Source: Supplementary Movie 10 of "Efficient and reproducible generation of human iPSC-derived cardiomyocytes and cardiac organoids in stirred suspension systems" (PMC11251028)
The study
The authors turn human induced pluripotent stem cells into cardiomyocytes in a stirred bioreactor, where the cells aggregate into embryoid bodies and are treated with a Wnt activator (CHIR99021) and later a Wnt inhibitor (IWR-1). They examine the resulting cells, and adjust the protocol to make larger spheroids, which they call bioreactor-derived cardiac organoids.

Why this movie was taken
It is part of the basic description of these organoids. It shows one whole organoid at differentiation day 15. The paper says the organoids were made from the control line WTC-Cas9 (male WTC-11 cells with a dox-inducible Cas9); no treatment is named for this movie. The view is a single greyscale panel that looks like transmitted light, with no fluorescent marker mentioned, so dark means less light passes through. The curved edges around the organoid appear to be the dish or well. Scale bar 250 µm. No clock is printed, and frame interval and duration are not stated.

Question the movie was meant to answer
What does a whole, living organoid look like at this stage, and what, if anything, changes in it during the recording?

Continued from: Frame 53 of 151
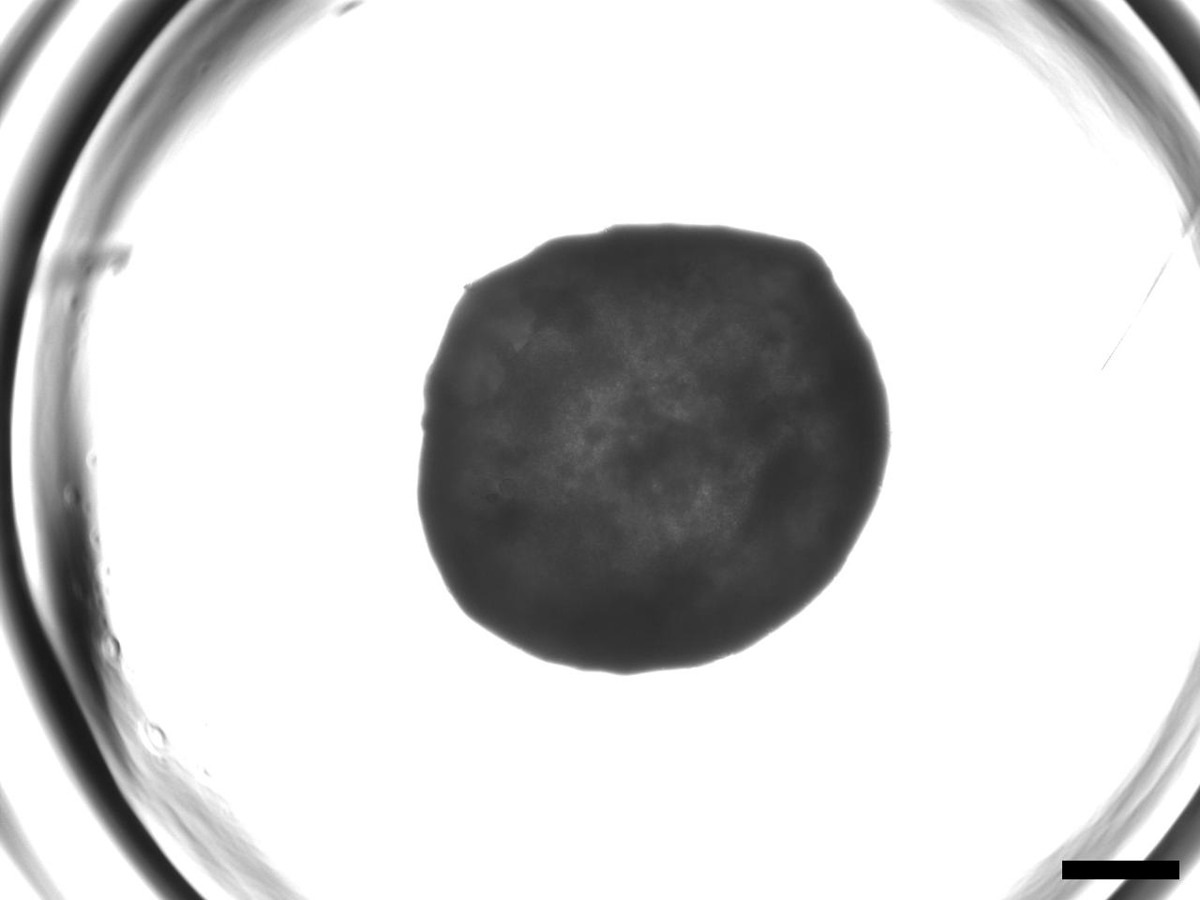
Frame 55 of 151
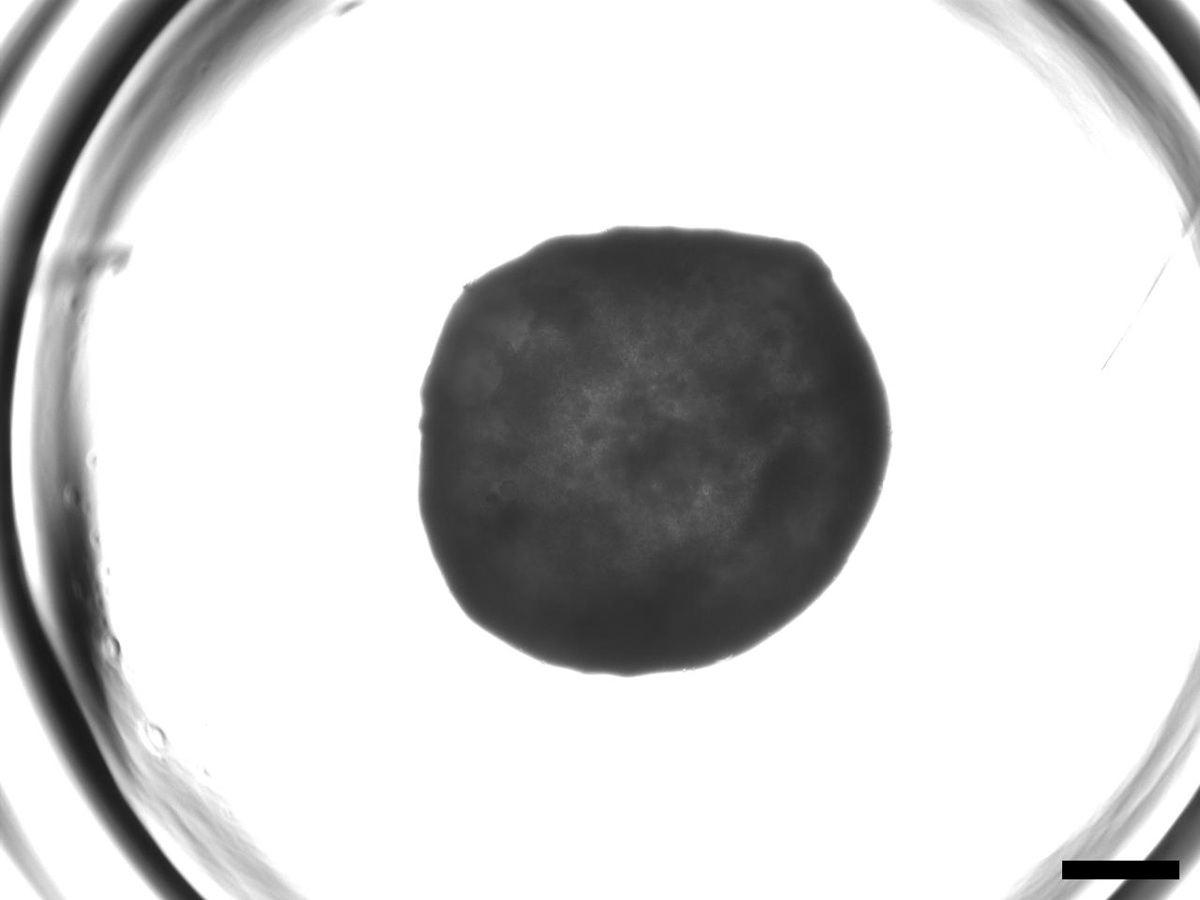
The organoid is in the middle of its fast relaxation rather than at its end: the area covered by the inner patches recovers from nearly 4% to about 2% below rest. The tagged shoulder keeps easing outward by about 5 µm with its tag in profile. The border between the shoulders sinks by 5–8 µm, the notched shoulder grows more angular, and the small notch beneath it reappears, probably as its surface unfolds. The underside moves outward by about 5 µm.

Cardiomyocytes are probably losing active tension quickly now as calcium falls and cross-bridges detach. The outline encloses about 1% more area than at rest, a small overshoot. At the same time patches in the lower interior reach their greatest displacement, almost 30 µm from rest toward the shoulders. Outward border with inward interior suggests that the aggregate has rolled or twisted slightly as tension fell unevenly, although persistent shortening of the lower tissue would look similar. No corner is pulled sharply inward, so nothing suggests a second beat yet.

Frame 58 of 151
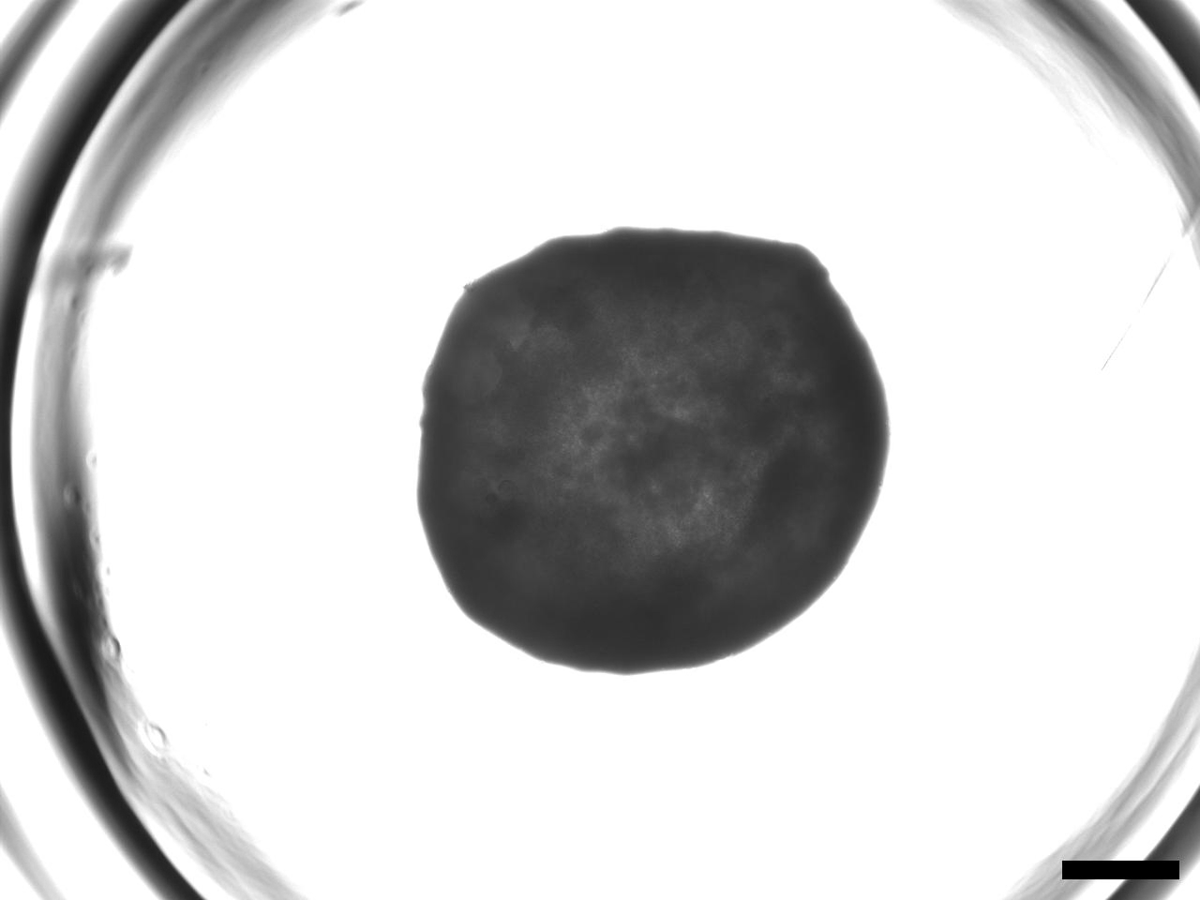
The organoid completes most of its relaxation in these three frames. The inner patches spread back to within about 0.5% of their resting area, from 2% below it. The lower interior, which had been displaced most, slides back by about 15 µm, and the outline's small overshoot shrinks to about a third. The border between the shoulders sinks by about 4 µm, and the notched shoulder and the flank beyond it ease inward by 4–7 µm, with the notch becoming more distinct. The tagged shoulder settles inward by about 3 µm and keeps its tag in profile.

The cardiomyocytes have probably cleared most of their calcium and released their cross-bridges, so what remains is mainly a small change of pose and slow, viscous settling of tissue and matrix. The inward easing of the border is gradual, and the interior spreads rather than converges, unlike the start of the beat, so it is not a second contraction.

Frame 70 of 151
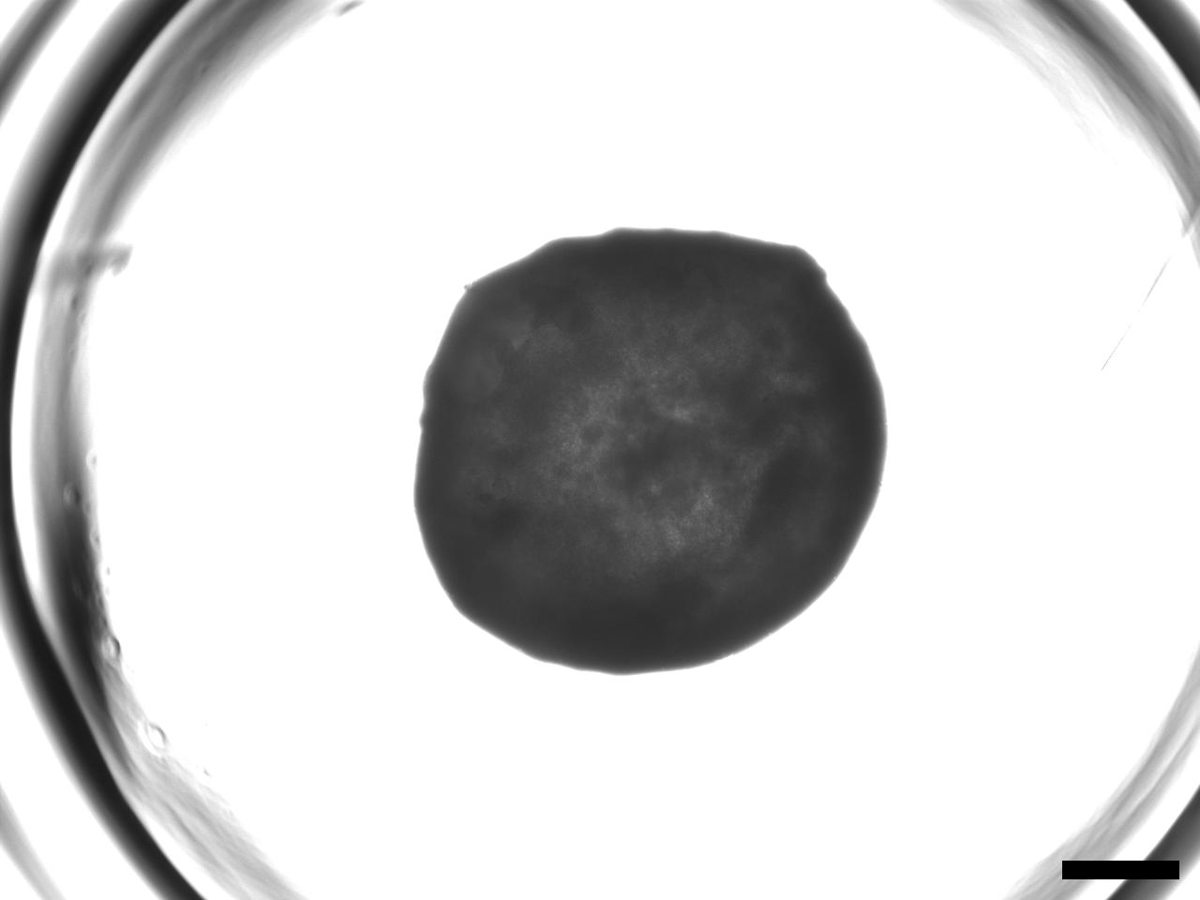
The organoid has settled into rest between beats: over these twelve frames only a slow recoil remains, and no second contraction appears. The flank on the tagged side eases outward by roughly 7–9 µm, while the notched shoulder and the flank below it move in by about 5 µm, so the overall width is nearly unchanged. Patches in the lower interior return by another 9 µm or so, close to where they were before the beat. The tag keeps its place.

The inner patches have almost their resting spacing throughout, so active shortening is already over; one side gains about what the other loses, as when a rolled or twisted aggregate turns back to its resting pose, with viscous settling of its outer tissue. The cardiomyocytes are probably in diastole, with calcium low and few cross-bridges attached. The tissue appears to twitch and then stay quiet, although weak or deep local activity could be hidden.

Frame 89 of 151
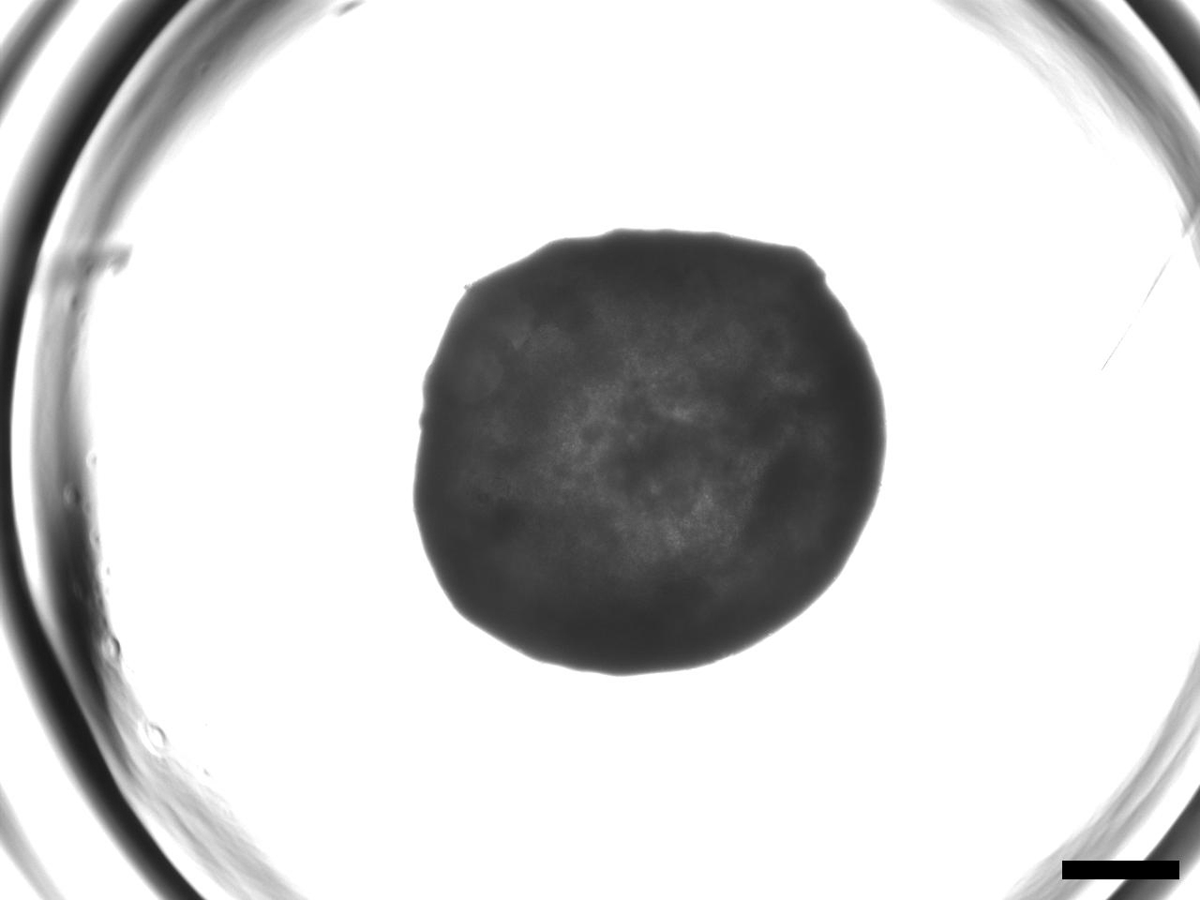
The organoid stays at rest, with no contraction over these nineteen frames. Its two shoulders, notch and tag keep their places, and the inner patches hold their arrangement. The creep of the last interval continues only as a slowing movement of 2–3 µm, with no corner pulled in and no flank bulging. The cardiomyocytes are therefore probably in diastole, with low calcium and relaxed sarcomeres.

This slow settling retraces the one at the start of the recording almost exactly: the outline passes through the shapes of frames 1–20 at frames 67–86. The opening creep was therefore probably the tail of an earlier contraction, about 24 frames before the recording began, although handling could have left a similar recoil. That would put the unseen beat roughly 65 frames before the seen one. About 46 frames have now passed since that beat began, so the next is not overdue on this estimate. Slow spontaneous firing, perhaps from a few pacemaker-like cells that depolarise gradually between beats, would fit.

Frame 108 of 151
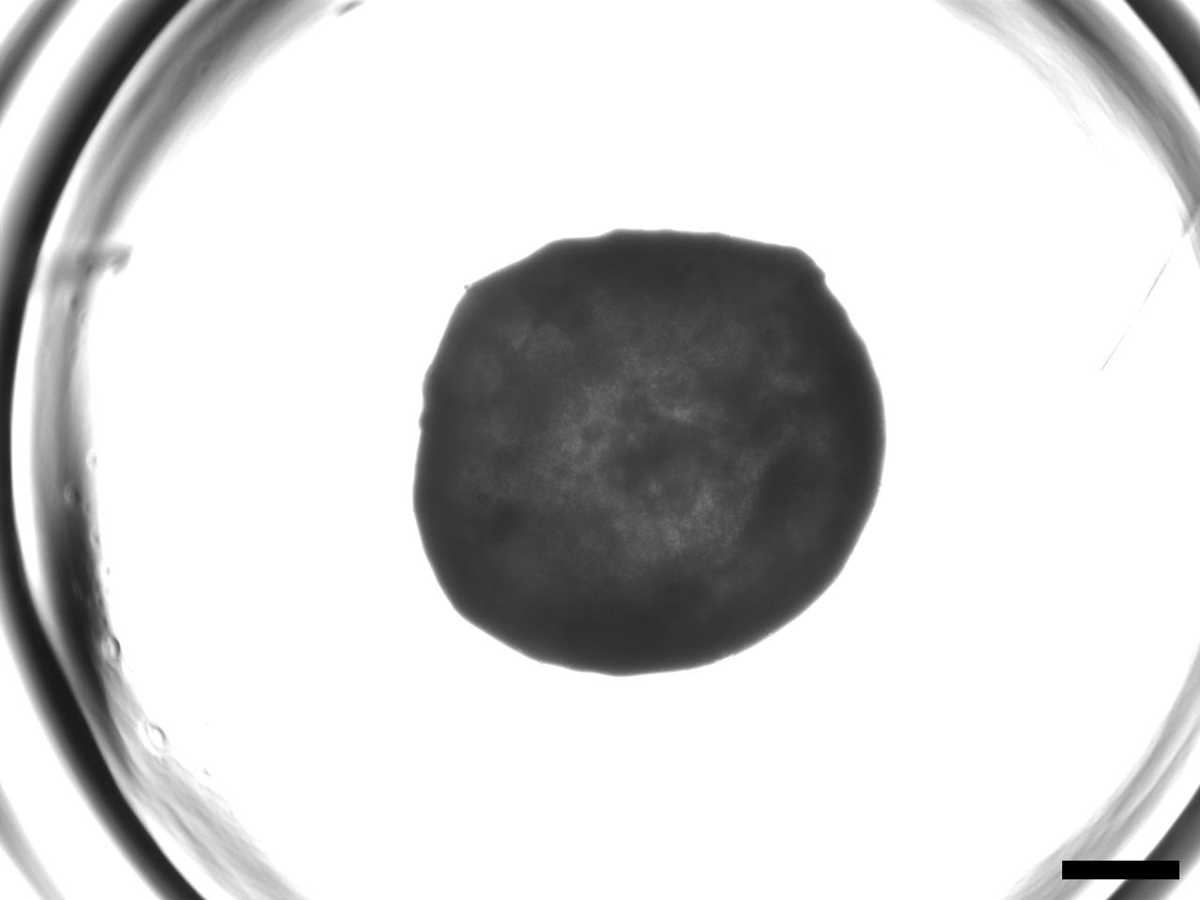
The organoid stays in its resting phase, with no contraction over these nineteen frames. Its shoulders, notch, tag and inner patches all hold their places, and the slow creep after the beat has now ended, so the tissue appears to have reached a stable resting shape. A beat like the first one is unlikely to have been missed, because that deformation took more than ten frames to recoil and would have left the border displaced.

About 65 frames have passed since that beat began. If the rhythm is regular, its period must be longer than this; irregular or isolated firing fits equally well. The cardiomyocytes probably remain in diastole, with calcium low and few cross-bridges attached, while any pacemaker-like cells have either not yet depolarised to threshold or have failed to excite their neighbours. The outline cannot separate these possibilities, nor exclude weak activity deep inside.

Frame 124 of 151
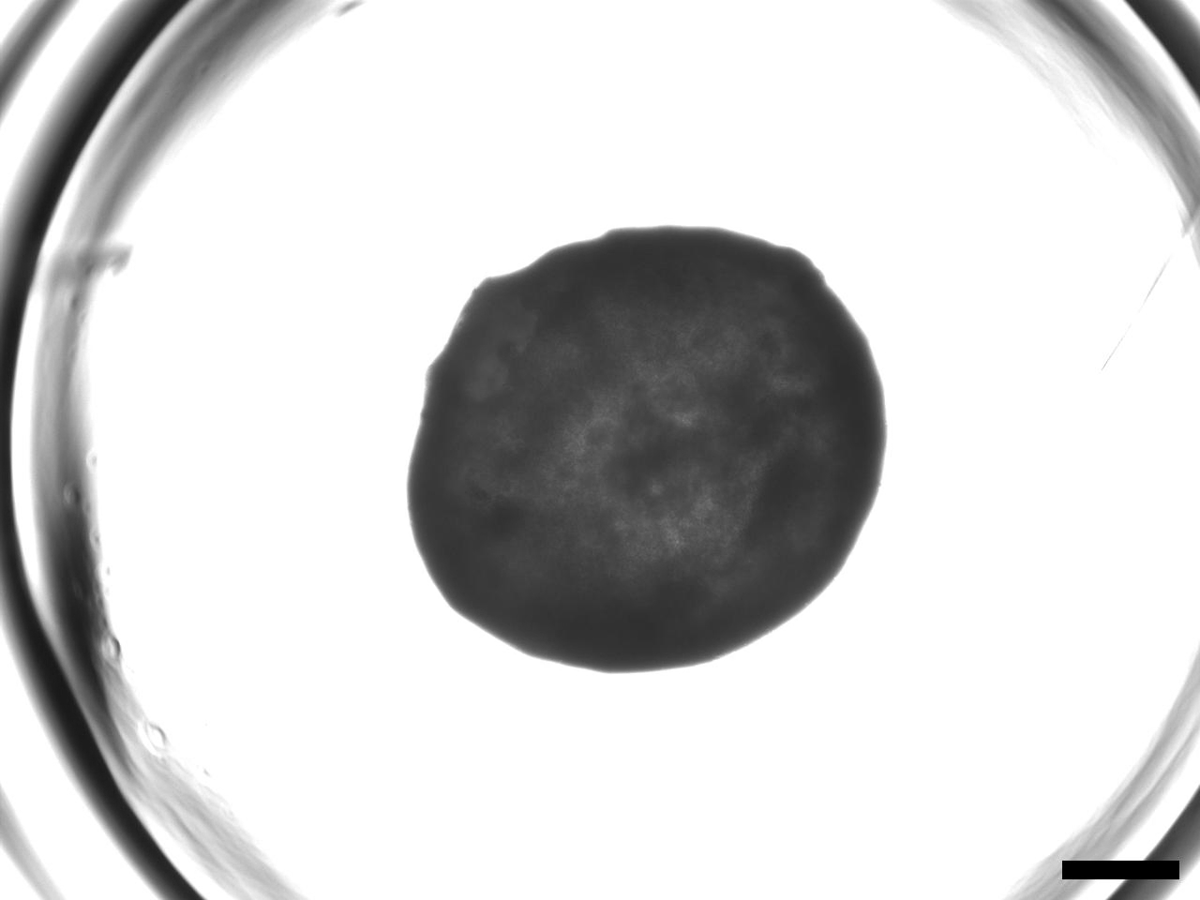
The organoid contracts a second time, so the first beat was not an isolated event. The tissue stays at rest through frame 122, then within two frame steps the border at the tagged shoulder is pulled inward by roughly 20 µm, its tag disappears from profile and a hollow forms beside it. The flank on the tagged side and the border between the shoulders bulge outward by about 10–14 µm. Patches beneath the tagged shoulder shift inward by about 13 µm, and the inner patches together now cover roughly 3% less area than at rest.

This beat starts differently from the first. Then, both shoulders moved in the same frame step and the notched side's flank bulged; now the tagged shoulder moves about 13 µm in the first step while the notched side stays still, following only in the next, and the tagged side's flank bulges instead. Excitation may have begun nearer the tagged shoulder this time and spread through gap junctions, but the site is unseen and one frame step is coarse. About 80 frames separate the two onsets. An earlier beat inferred from the opening creep would make the previous interval nearer 65, so the rhythm may not be regular.

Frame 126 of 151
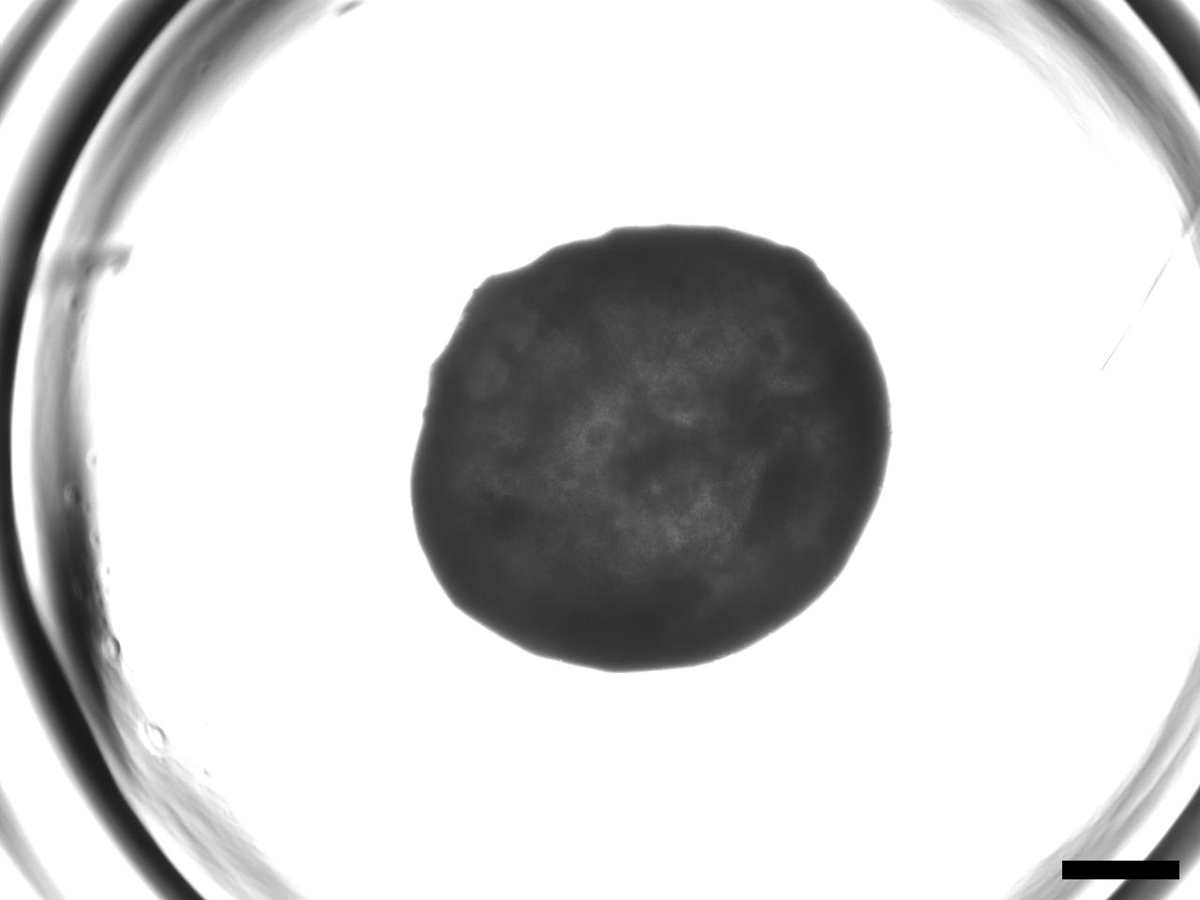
The organoid reaches the peak of its second contraction. The inner patches draw together until they cover about 5% less area than at rest, compared with 3% in the last note, the same depth as in the first beat. Shortening has now spread across the body: the flank beyond the notch bulges outward by about another 10 µm, the flank on the tagged side, which bulged first, sinks back by about 9 µm, and patches in the lower interior begin to move toward the shoulders by about 8 µm. The tagged shoulder stays deeply indented, without its tag.

The two flanks exchanging their bulge while the interior tightens suggests that tissue on the notched side and below is now shortening or being pulled, after the tagged side led. Despite its different start, the outline now closely resembles that of the first beat at the same stage, so a fixed layout of muscle and softer tissue probably sets the fully contracted shape wherever excitation begins. A slight roll of the body may contribute to the exchange. Calcium is probably near its peak effect on the sarcomeres, though it is not visible here.

